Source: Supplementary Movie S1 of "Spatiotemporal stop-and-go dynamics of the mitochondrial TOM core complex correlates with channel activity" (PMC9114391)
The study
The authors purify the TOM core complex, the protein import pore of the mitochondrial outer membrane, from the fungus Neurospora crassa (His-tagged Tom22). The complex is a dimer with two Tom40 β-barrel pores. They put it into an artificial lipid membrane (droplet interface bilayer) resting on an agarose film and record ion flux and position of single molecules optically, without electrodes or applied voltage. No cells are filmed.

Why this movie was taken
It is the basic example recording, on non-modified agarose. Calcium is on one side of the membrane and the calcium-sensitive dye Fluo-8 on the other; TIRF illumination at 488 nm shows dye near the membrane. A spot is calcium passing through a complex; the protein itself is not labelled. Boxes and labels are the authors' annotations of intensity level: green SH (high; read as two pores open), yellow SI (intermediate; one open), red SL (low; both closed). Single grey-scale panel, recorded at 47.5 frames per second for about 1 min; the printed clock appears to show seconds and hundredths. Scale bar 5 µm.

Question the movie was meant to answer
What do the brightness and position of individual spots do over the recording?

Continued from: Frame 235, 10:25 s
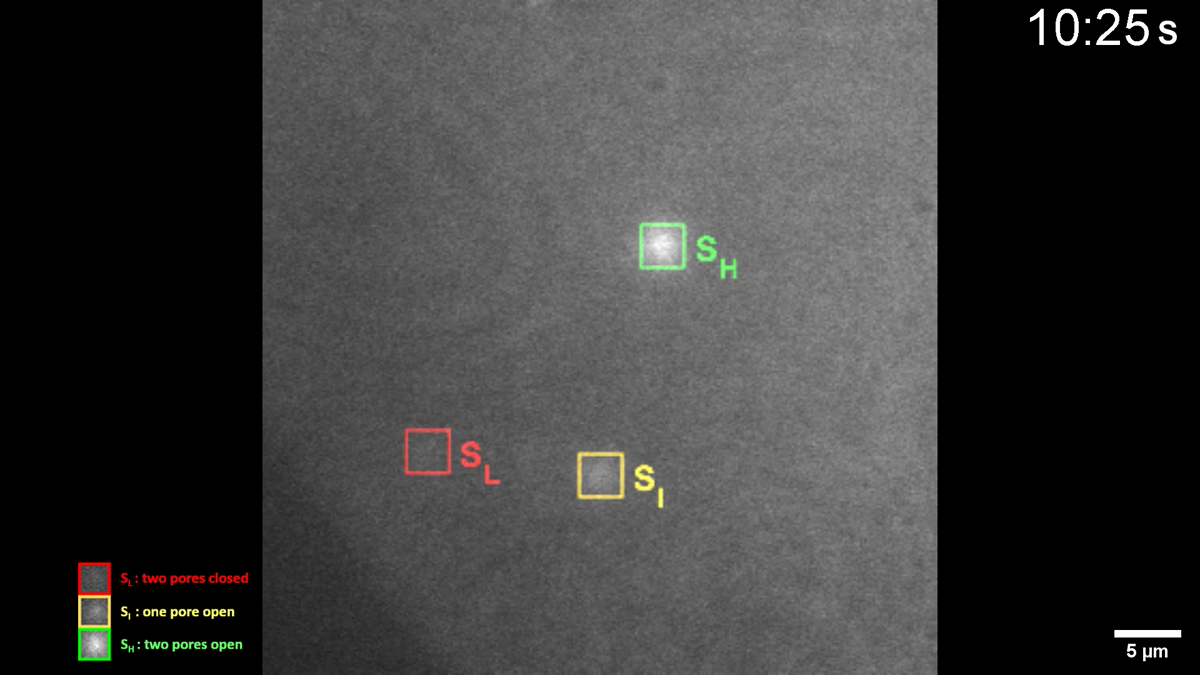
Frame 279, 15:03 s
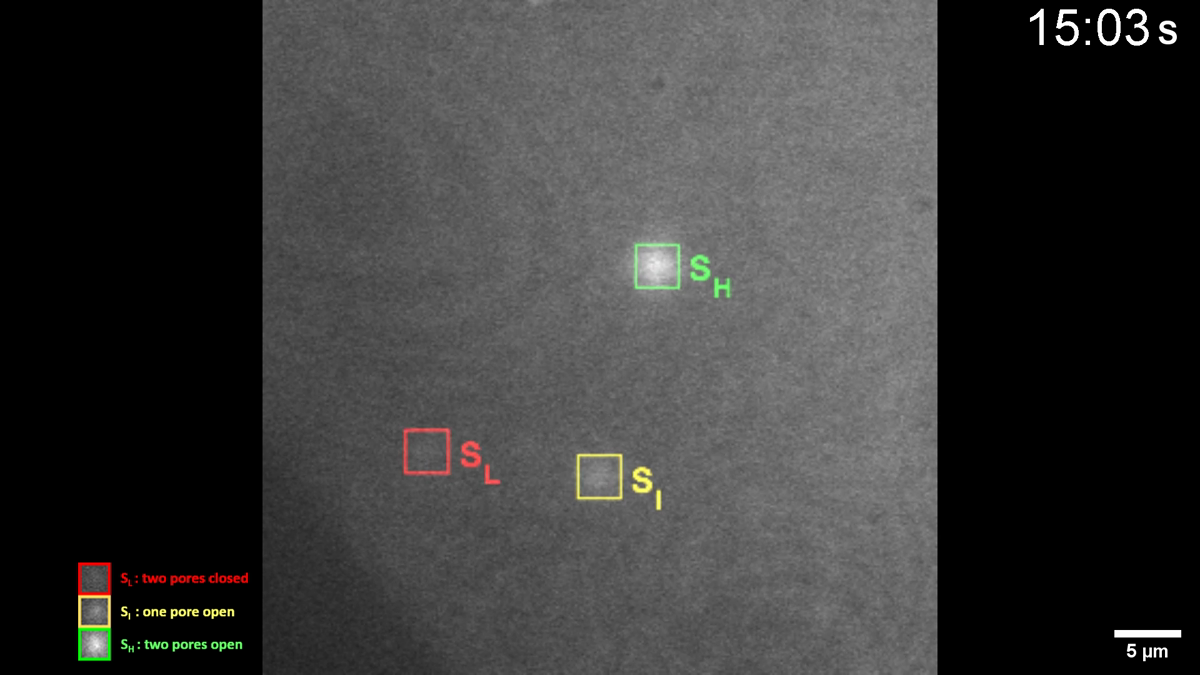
The mobile TOM core complex gates a second time, and this time it stops: it falls from high to lower flux, stands still, then recovers and moves on, so one Tom40 pore probably closed and reopened without applied voltage. Its plume has about half its high-state signal at four successive looks from 12:44 to 13:22, and is bright at 12:31 and 13:34, so this state lasted between 0.6 and 1.1 s. Return to a similar bright level supports reversible switching between discrete states, though a temporary blockage still fits. The one-pore complex keeps its flux, which again argues for a local change.

The complex moves about 0.8 µm into the low state, stays within 0.1 µm throughout it, and moves about 0.6 µm as flux returns. Closure and arrest therefore begin and end together to within 0.2 s, as a brief agarose contact that favours closure would produce; which comes first is not resolved.

Over the whole interval the complex wanders less, at roughly 0.4 µm²/s, with several nearly still steps at full flux, so pauses alone do not always close a pore.

The other two complexes stay put within localization error.

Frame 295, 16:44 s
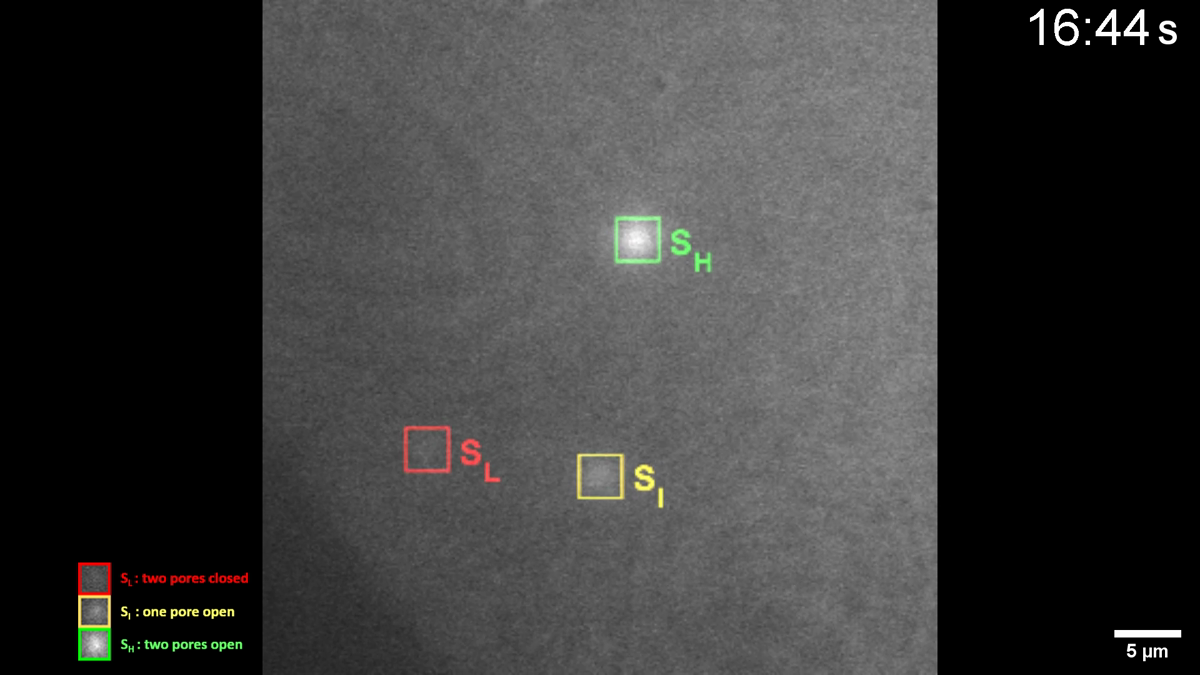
The mobile TOM core complex shows no gating event and keeps wandering. Calcium flux is high at every look, so both Tom40 pores were probably open for most or all of this roughly 1.7 s, although closures shorter than 0.2 s could be missed.

The complex first makes steps of about 0.2-1.2 µm with reversals, giving apparent diffusion near 0.6 µm²/s. It then covers about 2.1 µm in 0.2 s, ending about 2.5 µm from its previous position. Such a jump has a chance of well under 1 in 100 even at 1 µm²/s, so it is uncommon though not excluded among the hundred or so steps seen. Release from weak agarose contact is another possibility. If contact did slow it beforehand, that contact did not visibly reduce flux, so slowing alone still does not predict closure.

The one-pore complex stays within about 0.1 µm at low flux, brightening by about a third at two separate looks and falling straight back, perhaps a momentary rise in conductance. The closed one only jitters near background. High flux again accompanies mobility, without showing cause.

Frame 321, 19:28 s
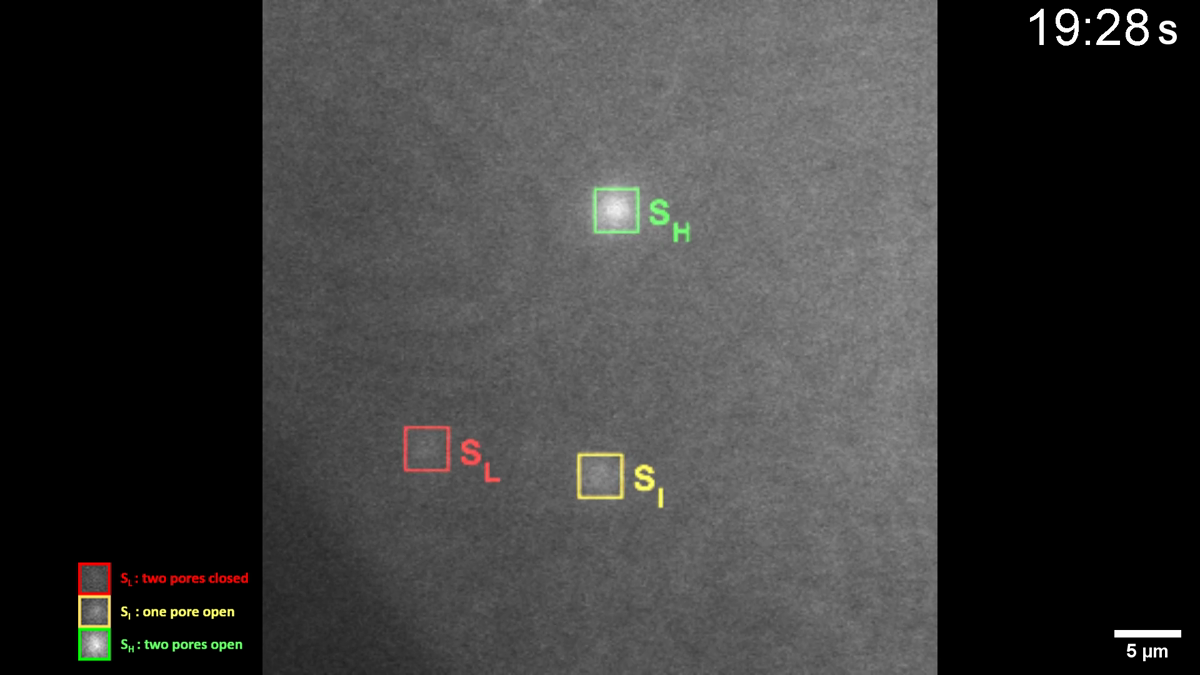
The mobile TOM core complex keeps conducting at its high level while it wanders, with no gating event, so both Tom40 pores are probably open for most of these 2.7 s. Closures shorter than about 0.2 s could be missed. In 19 s only two low-flux episodes have been caught, so this molecule clearly favours the two-pore-open state. That is in keeping with electrode work on TOM complexes, which describes voltage-sensitive gating with switching between substates at high voltages (PMC12648644).

The complex takes steps of about 0.2-1.3 µm with partial reversals, ending nearly 3 µm away. Diffusion is roughly 0.7 µm²/s, ordinary for its mobile stretches. Nearly still steps again occur at full flux, as chance in a random walk would allow.

The one-pore complex stays within about 0.1 µm at steady flux. The closed complex has a faint but real signal, about a third of the one-pore level, and near the end it rises by more than half for several looks. A small leak through pores counted as closed could vary in this way. Mobility and high flux still go together, without showing cause.

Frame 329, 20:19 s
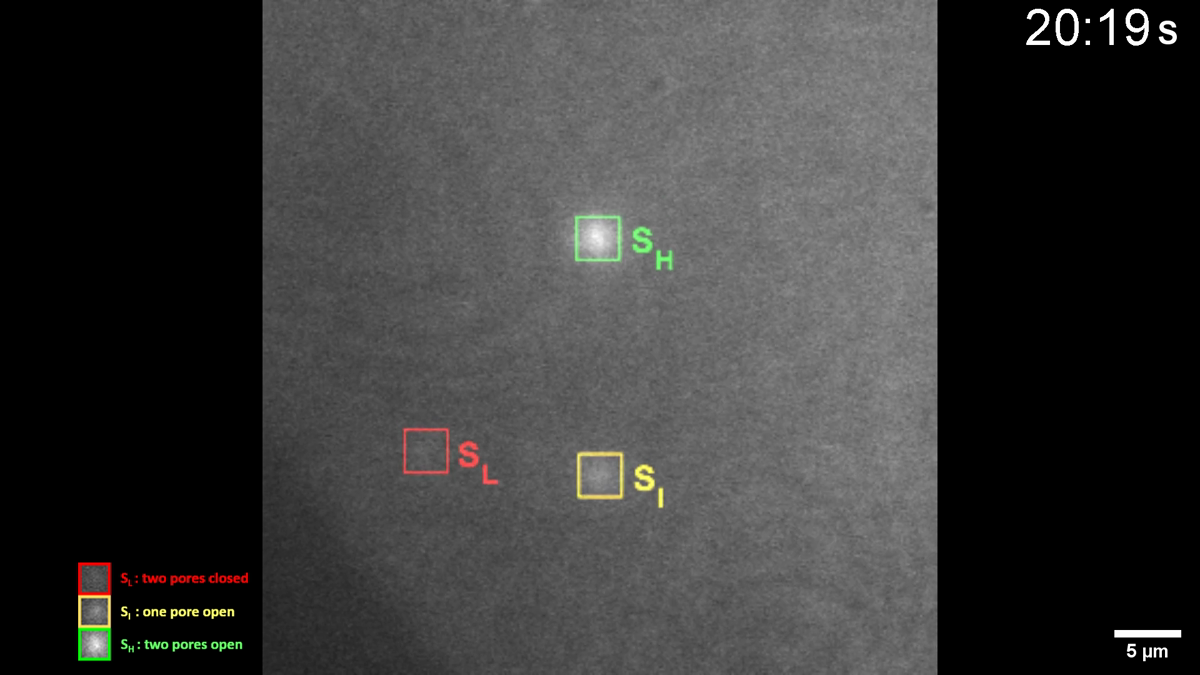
The mobile TOM core complex stays in its high-flux state and keeps diffusing through the lipid, with no gating event, so both Tom40 pores are probably open for most of these 0.85 s. Closures shorter than about 0.2 s could be missed. Its plume stays bright through steps of about 0.5-0.8 µm, ending some 2.5 µm from its previous position and about 2 µm nearer the one-pore complex. Steps in roughly the same direction are ordinary for a random walk, and apparent diffusion is about 0.6 µm²/s, close to its usual value. The slight dimming between them is within flicker.

The one-pore complex stays within about 0.1 µm at steady, low flux, still consistent with a hold on the agarose. The closed complex loses the small extra signal it had gained and returns to its usual faint level midway, as if a slight leak had subsided. Its marked position shifts by up to about 0.4 µm and partly returns. With so little calcium signal, this is probably localization error, so its immobility is less certain than that of the one-pore complex.

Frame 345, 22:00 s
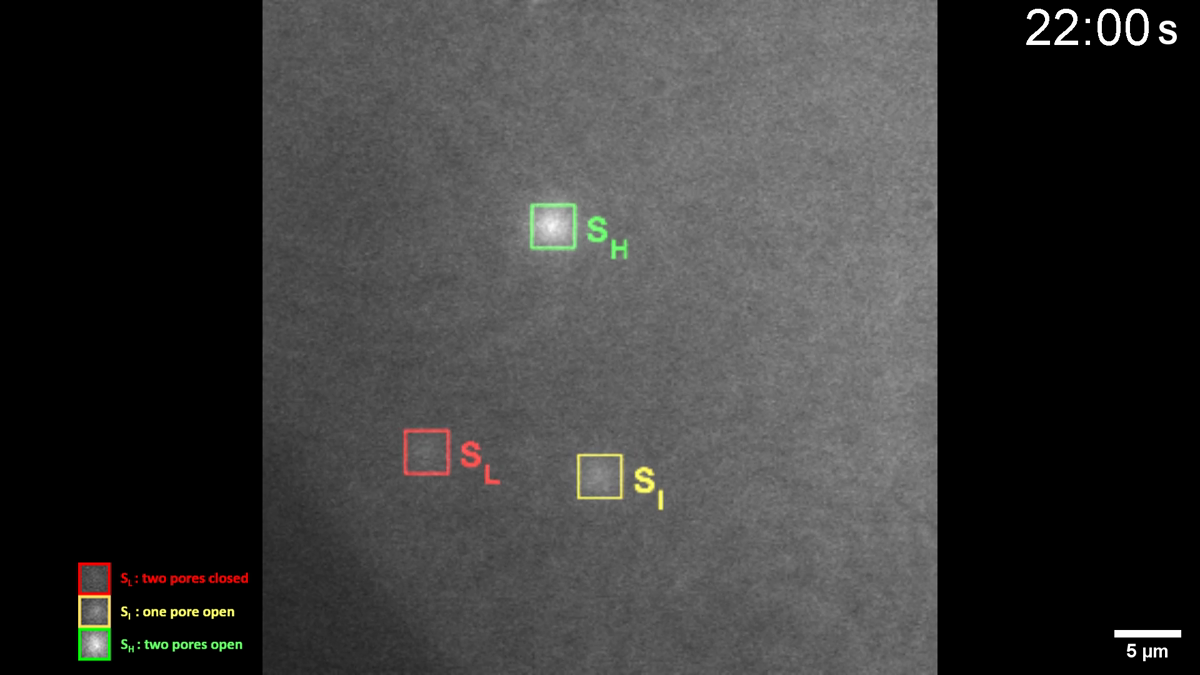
The mobile TOM core complex gates twice, dropping to about half its high-level flux and recovering each time, so one Tom40 pore probably closed and reopened twice, although brief blockages would look the same. Its plume is faint at 20:31 and again at 21:34, and bright at the looks 0.2 s before and after, so each low state lasted under about 0.4 s. Episodes this brief could easily have been missed earlier.

The first dip falls inside a pause: the complex stays within about 0.2-0.3 µm for four looks, and flux is already high again before it moves off by about 1 µm. A pore can therefore reopen before the complex moves off. Around the second dip it makes steps of only about 0.4 and 0.3 µm, with steps of more than 1 µm at full flux just before and just after. Both dips thus coincide with slower movement, but a complete stop at the second is not shown. Apparent diffusion over the interval is about 0.6 µm²/s.

The faint spot looks brighter than the one-pore complex, perhaps from uneven illumination. The other two complexes keep their positions, and the one-pore complex keeps its flux, so the switches are again local.

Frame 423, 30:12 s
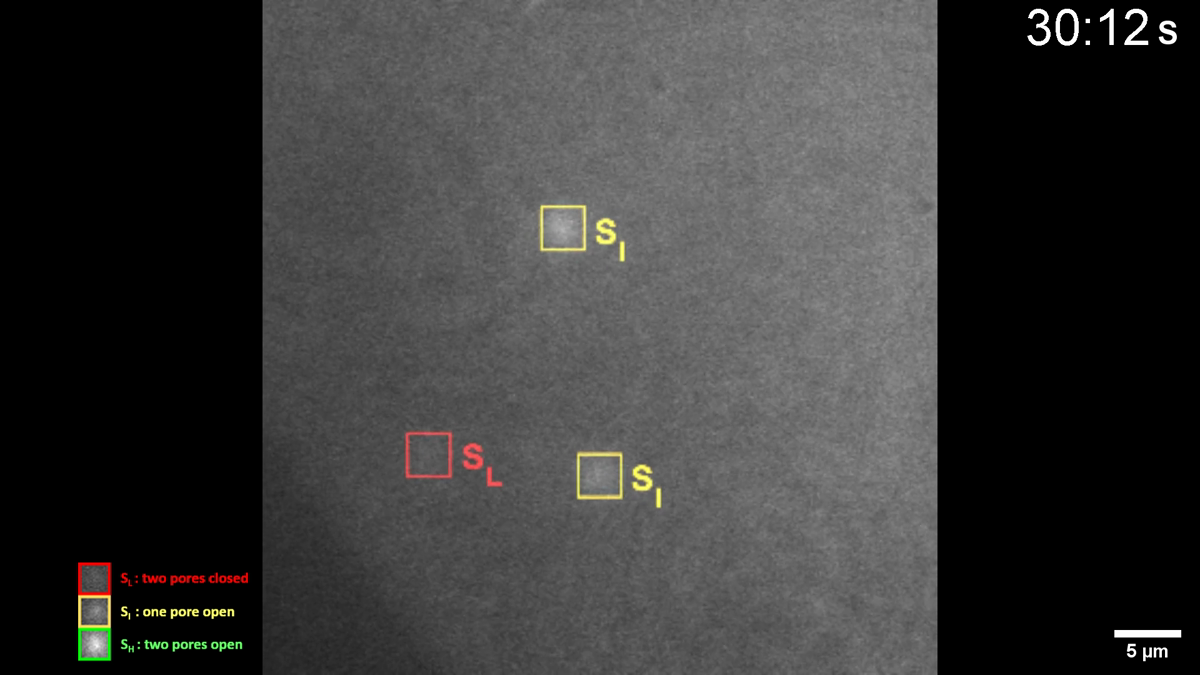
The mobile TOM core complex stops and settles into the intermediate-flux state (the lower flux of earlier notes), probably with one Tom40 pore closed. It first wanders with its bright plume, passing close to its eventual resting place, moving about 2 µm off and returning. Flux then drops by half between 24:44 and 24:57, and for the next 5 s the spot is faint and within about 0.1 µm of one place. Free diffusion would carry it 0.8 µm or so between looks 0.2 s apart, so it is almost certainly held, probably by the agarose, perhaps through Tom22. Simulations in other work find that restraining Tom22 can bias a Tom40 pore toward a narrower form (PMC12648644).

The complex is within about 0.25 µm of that place at high flux at the last two looks, but it still shifts by 0.2-0.4 µm between looks, so arrest and closure coincide to within about 0.2 s. This arrest gives no sign of a delay before closure, unlike the earlier full-flux stall.

While held, the intermediate flux sinks by about 15% and partly recovers, more than frame-to-frame flicker. The spot is about a third brighter than the steady one-pore complex; illumination is brighter here, which explains at least part of this. Both other complexes stay within localization error with no lasting change in flux.

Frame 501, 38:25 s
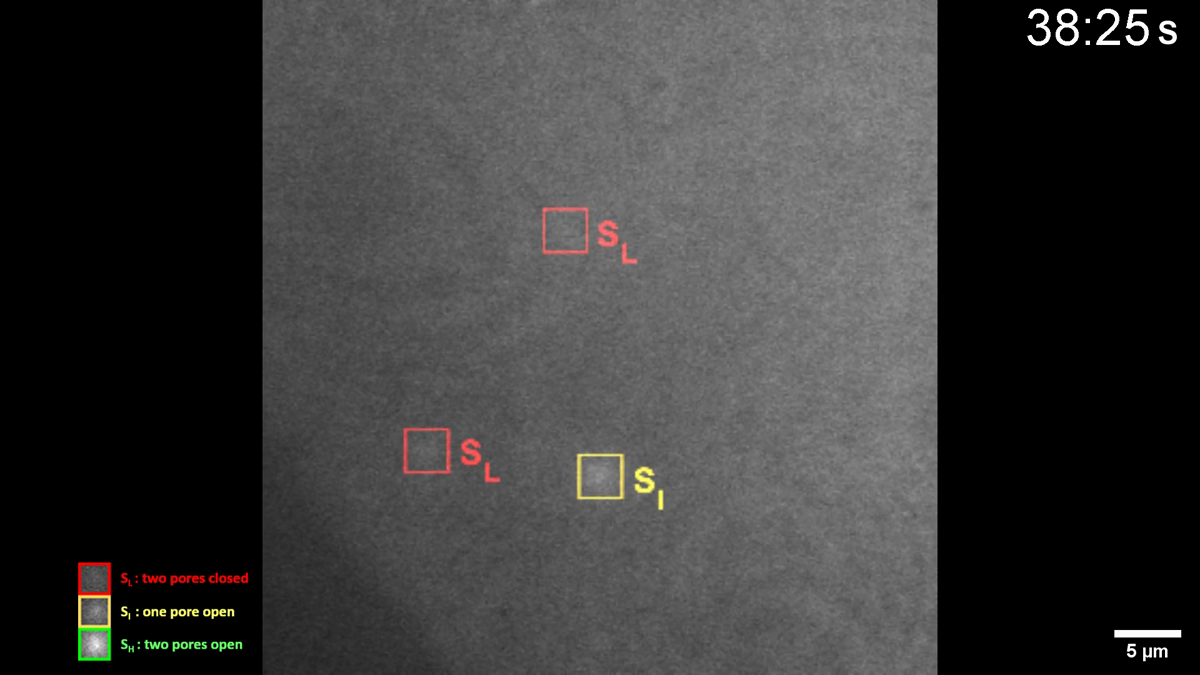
The stopped TOM core complex loses its remaining calcium flux, regains it briefly and loses it again, so its second Tom40 pore has probably closed, reopened and closed. First the intermediate flux dips for one look and steps up by about a fifth near 30:38 without movement, perhaps a change in the open pore's conductance. At 34:00 the spot is still there; by 34:13 it has sunk almost into background, after an intermediate state of about 9 s. It stays dark until 37:35, returns to the intermediate level at 37:47 for about 0.6 s, and is dark again by 38:25. This rules out loss of the complex or permanent damage, though reversible blockage still fits.

The spot returns within about 0.1 µm of its old place, and a residual signal about a sixth as strong stays centred there in the dark. The wandering of the marked position is therefore localization error; the complex is still held. Steps from high through intermediate to low fit a dimer closing its pores separately.

The one-pore complex also gates: at 32:06 its spot vanishes for a single look and is back 0.2 s later, so its remaining pore probably closed briefly. Its marked position jumps about 1 µm then, but only because there was nothing to locate. Otherwise its flux is steady, which argues against bleaching or a lost calcium gradient.

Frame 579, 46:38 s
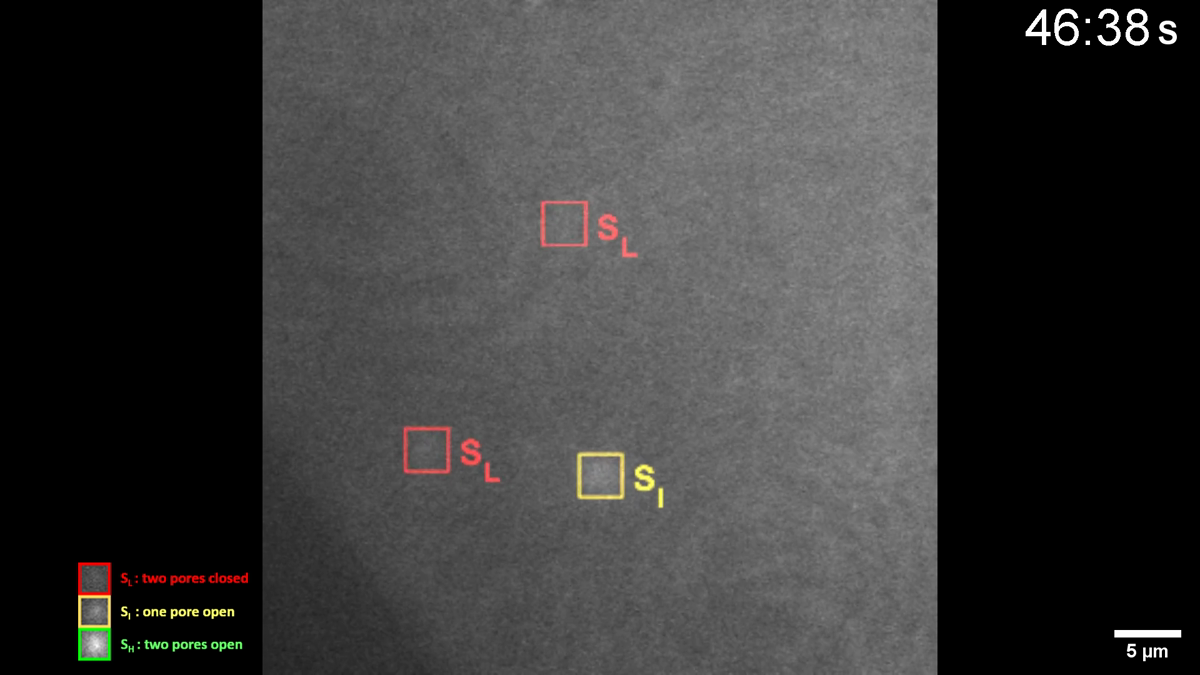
The stopped TOM core complex stays in its low-flux state and none of the three switches, so both its Tom40 pores have probably been closed since about 38:25, for 8 s, barring reopenings shorter than about 0.2 s. Its dips while mobile recovered within about 1 s, so this closure is of a more persistent kind, perhaps because the hold on the agarose is firmer.

Its marked position jitters by up to about 0.7 µm, but that follows noise. Averaged over several seconds, a residual signal of about a seventh of the intermediate level remains centred within about 0.1 µm of where the complex stopped. The complex is therefore still present and still held. The remainder may be a small leak through the closed pores, similar in size to the faint signal of the complex labelled closed from the start.

The one-pore complex stays within about 0.1 µm, its flux steady apart from one look about 40% brighter, so the calcium gradient and dye still work. No complex now moves freely or conducts at the high level, consistent with high flux accompanying mobility but not showing cause.

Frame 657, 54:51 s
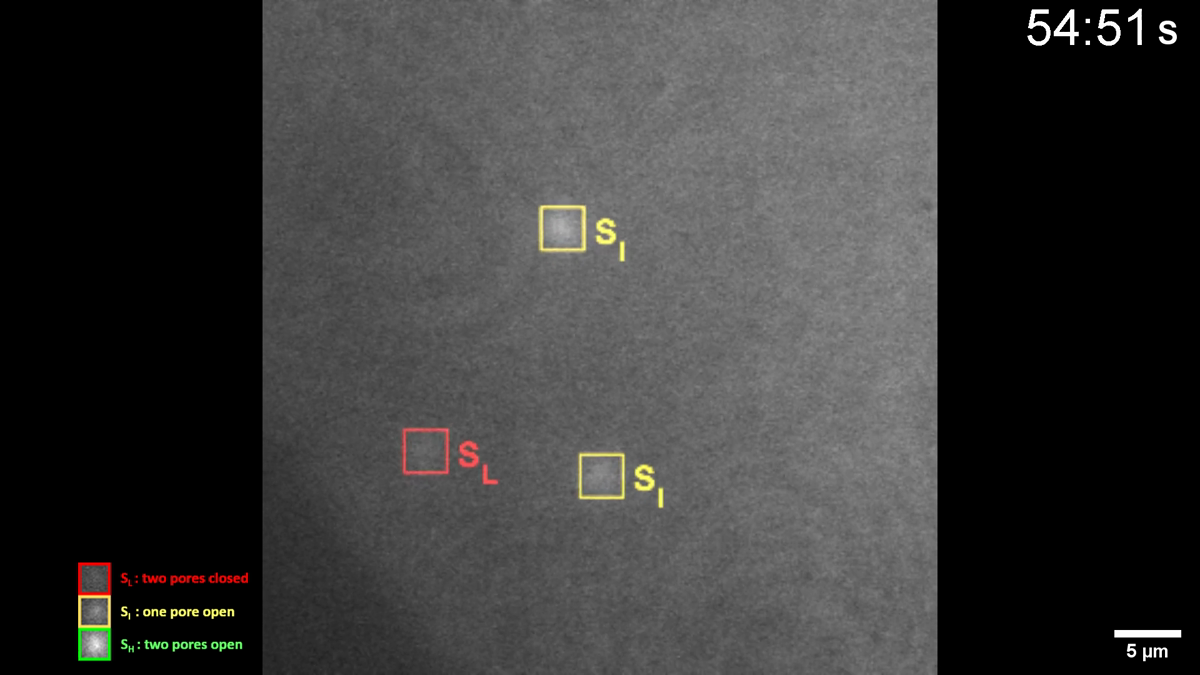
The stopped TOM core complex recovers part of its calcium flux without moving off, so one Tom40 pore has probably reopened while its partner stays shut. Its spot returns between 46:51 and 47:03 and keeps the intermediate brightness to the end of the interval, nearly 8 s, apart from a dip around 51 s. At 50:51 and 51:03 its flux falls well below the intermediate level, though to about twice the usual dark level, and it is back by 51:16: probably a short closure, perhaps incomplete. The dark state before this had lasted about 8.5 s and was reversible, which makes loss of the complex or permanent damage unlikely; a slowly clearing blockage still fits.

The spot reappears where it last stood and stays within 0.1 µm at every bright look, whereas free diffusion would carry it about 0.8 µm between looks. The hold therefore permits reopening. While held, however, the complex has not regained high flux: one look is labelled high, but its signal is only about 10% up. That is consistent with agarose contact favouring closure.

The reopened complex again outshines the one-pore complex, which stays in place at mostly steady flux, with a few single looks 30-50% brighter. The closed one remains near background.

